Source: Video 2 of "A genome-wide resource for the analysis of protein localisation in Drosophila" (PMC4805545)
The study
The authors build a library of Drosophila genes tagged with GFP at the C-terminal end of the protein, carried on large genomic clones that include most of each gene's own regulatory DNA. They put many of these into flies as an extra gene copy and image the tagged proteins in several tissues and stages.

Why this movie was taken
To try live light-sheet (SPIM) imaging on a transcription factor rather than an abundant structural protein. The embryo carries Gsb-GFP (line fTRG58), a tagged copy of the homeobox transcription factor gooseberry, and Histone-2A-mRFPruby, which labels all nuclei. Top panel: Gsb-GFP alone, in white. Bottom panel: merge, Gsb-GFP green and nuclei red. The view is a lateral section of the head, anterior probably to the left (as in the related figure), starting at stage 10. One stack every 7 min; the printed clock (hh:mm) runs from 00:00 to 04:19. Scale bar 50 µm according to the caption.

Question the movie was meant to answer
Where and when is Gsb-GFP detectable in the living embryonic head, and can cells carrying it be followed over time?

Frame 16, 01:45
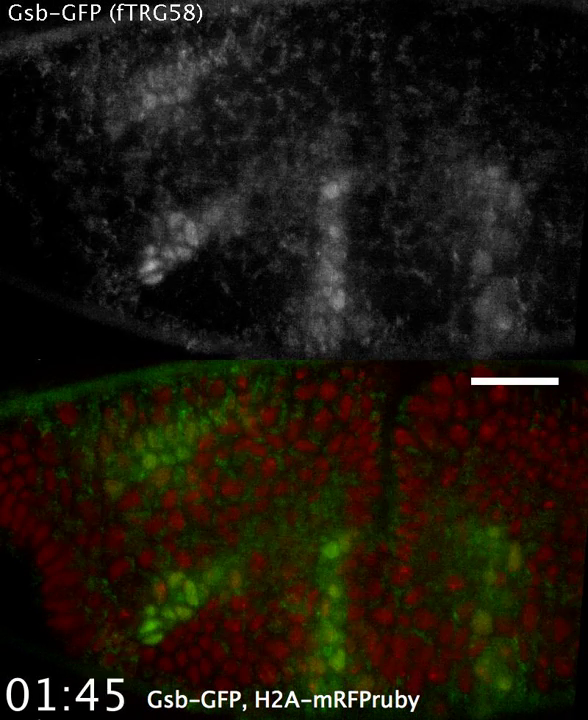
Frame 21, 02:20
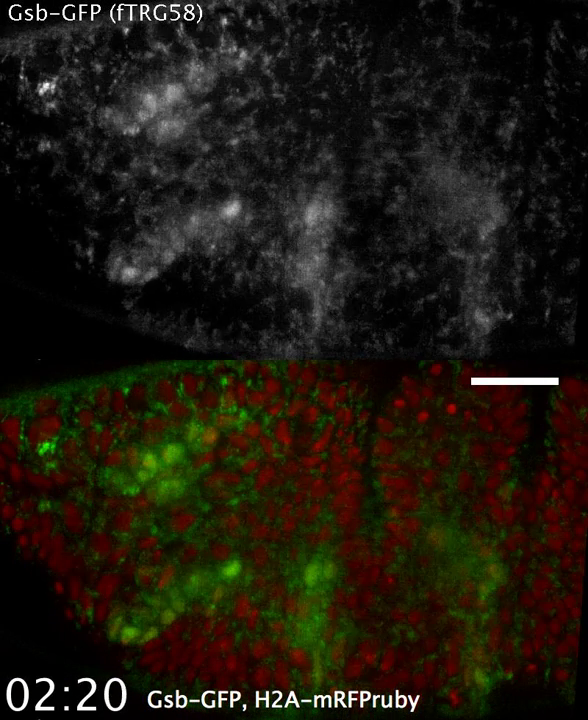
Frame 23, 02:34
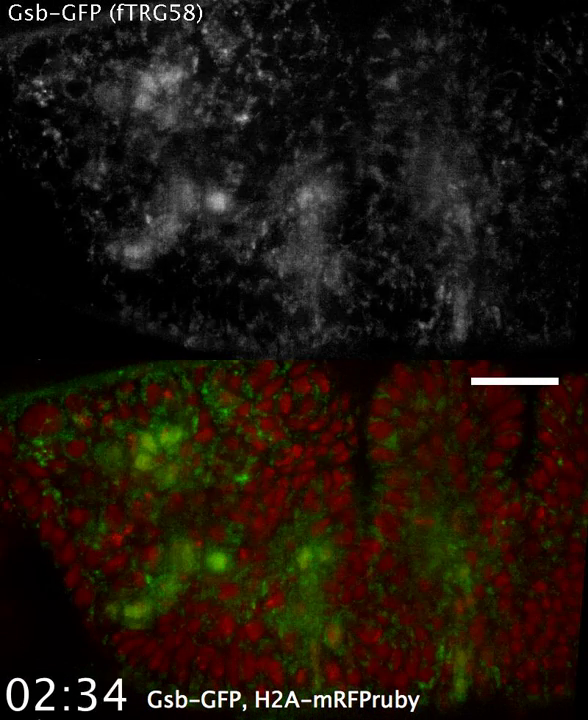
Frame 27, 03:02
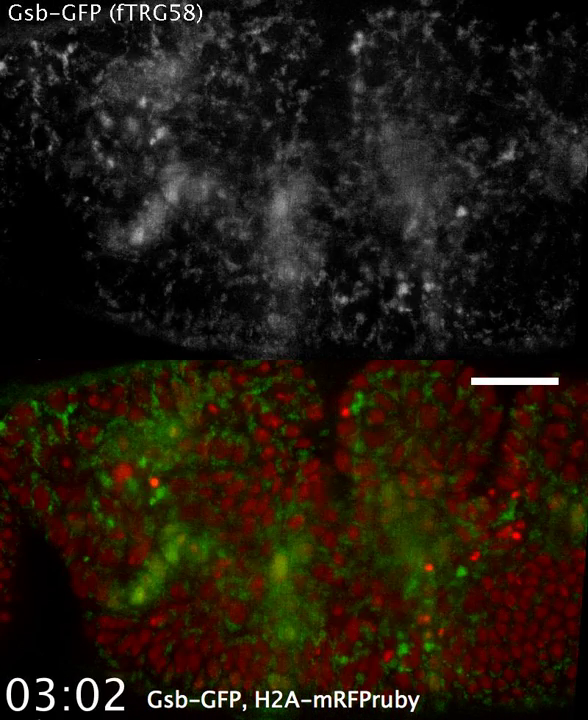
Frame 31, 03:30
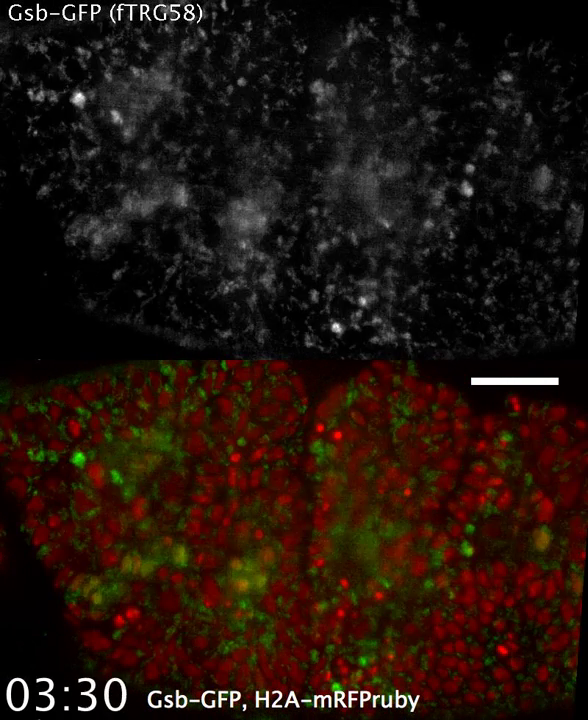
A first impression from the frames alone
Two matching Gsb-bright nuclei cap the dorsal ends of neighbouring Gsb domains at the same dorsoventral level. Seen: from about 02:13 to 02:48, while most nuclei in both domains blur, one or two sharp Gsb-GFP-positive nuclei remain at the dorsal end of the front row and of the stripe ahead of the furrow. They lie at nearly the same dorsoventral level and stay roughly 40-50 um apart by eye over several stacks. The notes follow the front-row nucleus but do not mention its counterpart. Known: serially repeated neuroblasts and sensory precursors arise at matching positions in neighbouring segments, and gsb acts in neuroblast identity. Inference: these could be serially homologous precursors that keep or raise Gsb while their neighbours lower it. Alternatively, the section may graze both domains at the same curvature, leaving only the dorsal ends in focus.

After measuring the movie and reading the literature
Bright Gsb nuclei at two stripe tops
For about half an hour a bright nucleus sits at the top of each of two neighbouring gooseberry stripes in one living fly head, but only the front one is clear, neither is exceptional for its stripe over the whole movie, and one flat section cannot show that they are matching cells.

The tests that would settle this finding cannot be run here: the full stack, the opposite side, a second Gsb-GFP embryo, and neuroblast or sensory markers. What follows describes two nuclei in one embryo, on one side, in one section.

Gooseberry (Gsb) fades from surface cells that become skin and persists in neural stem cells and their offspring. The first reader saw a sharp Gsb nucleus at the dorsal end of the front row and another at the dorsal end of the stripe ahead of the furrow, and suggested serially repeated precursors.

Both nuclei exist, with histone signal beneath them and no saturation, repeated frames or panel shift. They are unequal. The front one is 2.5-2.8 times its surroundings in frames 20-23. After local haze correction it is first in its row for GFP in 4 of 5 frames 20-24, but first for GFP relative to histone in only 3 of 5. Its partner is first in 4 of 4 usable frames, but among only two or three nuclei, and it is mostly a blurred peak. The caps were chosen because they are bright, so these ranks are partly circular. A nucleus at the ventral tip of the same row led more strongly in frames 12 and 17, so a dorsal leader is not exceptional.

The spacing is about right, 43-51 um. The tracked nuclei are level within 7 px in 7 of 7 frames 18-24 and 14 px apart in frame 25. The tops of the two domains were 13-45 px apart in 8 of 8 frames 10-17. A third stripe has a nucleus at that level in two frames. Section geometry and serial repetition could each give this. The front nucleus loses and regains GFP and histone together over frames 18-21, and its GFP-to-histone ratio does not rise steadily, as expected if it moves through focus.

The paper already reports the general behaviour, neuroblasts raising Gsb while epidermal cells lose it, in the deuterocerebral domain. Serial homology between tritocerebral and gnathal neuroblasts is established in fixed embryos, and Gsb-positive gnathal neuroblasts are known. What remains is a small description, not a mechanism. My preferred reading, Gsb-positive cells briefly aligned by the section, is an inference, as is the assignment of the two domains to intercalary and mandibular segments. Video 3 shows a different gene from below and is no control.

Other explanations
1. Serially homologous Gsb-positive precursors (about 20%). For: Gsb marks neuroblast rows 5 and 6; tritocerebral and mandibular neuroblasts have serial homologues; both caps rank high in GFP; a third nucleus is level in 2 frames. Against: the caps differ in contrast and sharpness; the domain tops were not level in 8 of 8 earlier frames; the front row is oblique, so image height is not its segmental dorsoventral axis; no second embryo or marker.
2. Pure section and focus effect with no real Gsb difference from neighbours (about 17%). For: GFP and H2A vary together in the front cap; the corrected lead in GFP/H2A is only 3 of 5 frames; stripe B has only 1-3 measurable nuclei. Against: the front cap leads in GFP excess in 4 of 5 frames.
3. Autofluorescent specks or debris (under 3%). Against: nuclear H2A profiles of ordinary size, followed over several stacks.
4. Sensory-organ precursors (low): untested.

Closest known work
Nearest: PMC4805545 (source; opened). Same line and movie, Gsb-high neuroblasts and Gsb-losing epidermis, in the deuterocerebral domain. Left as new: only a description of one bright nucleus at the dorsal end of each of two other domains in one embryo.
PMC4852520 (opened, passages): neuroblast maps of gnathal segments; 10 of 13 tritocerebral neuroblasts assigned to thoracic and usually gnathal counterparts; gsb-lacZ used as a marker. Serial homology here is therefore known; differs in fixed tissue and no live Gsb protein.
PMC5802887 (opened, passages): serially homologous gnathal lineages; row 5 neuroblasts express Gsb; fixed clones.
PMC9807459 (opened, passages): gnathal NB5-3 is Gsb-positive with Dpn and Wor at stages 12-14; fixed.
PMC5204121 and PMC2206033 (opened, searched for gsb/gooseberry): nothing relevant.
Gutjahr 1993 and Skeath 1995 are cited by these papers and were not opened.

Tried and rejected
Repeated frames, saturation, panel misregistration: rejected. Specks: rejected for these two by H2A overlap. Giant neuroblast nuclei: not supported (63rd-86th percentile). Rising Gsb in the front cap: not supported. The cap as an exceptional nucleus: not supported, since ventral-tip nuclei of the same row led more strongly in frames 12 and 17. My earlier statement that the front cap leads in GFP/H2A in all five frames was reduced to 3 of 5 after haze correction. The ranks are also partly circular, because the caps were chosen as bright. Smoothed-threshold dorsal edge and H2A outline failed. Topmost-nucleus picks at frames 23 (A) and 25-26 (B) are not the caps, so the caps' own heights are used there. Widths above about 25 px mean an unresolved spot. All ratios come from display-scaled video. Video 3 has no comparable lateral pair that I could identify by eye and is no control.

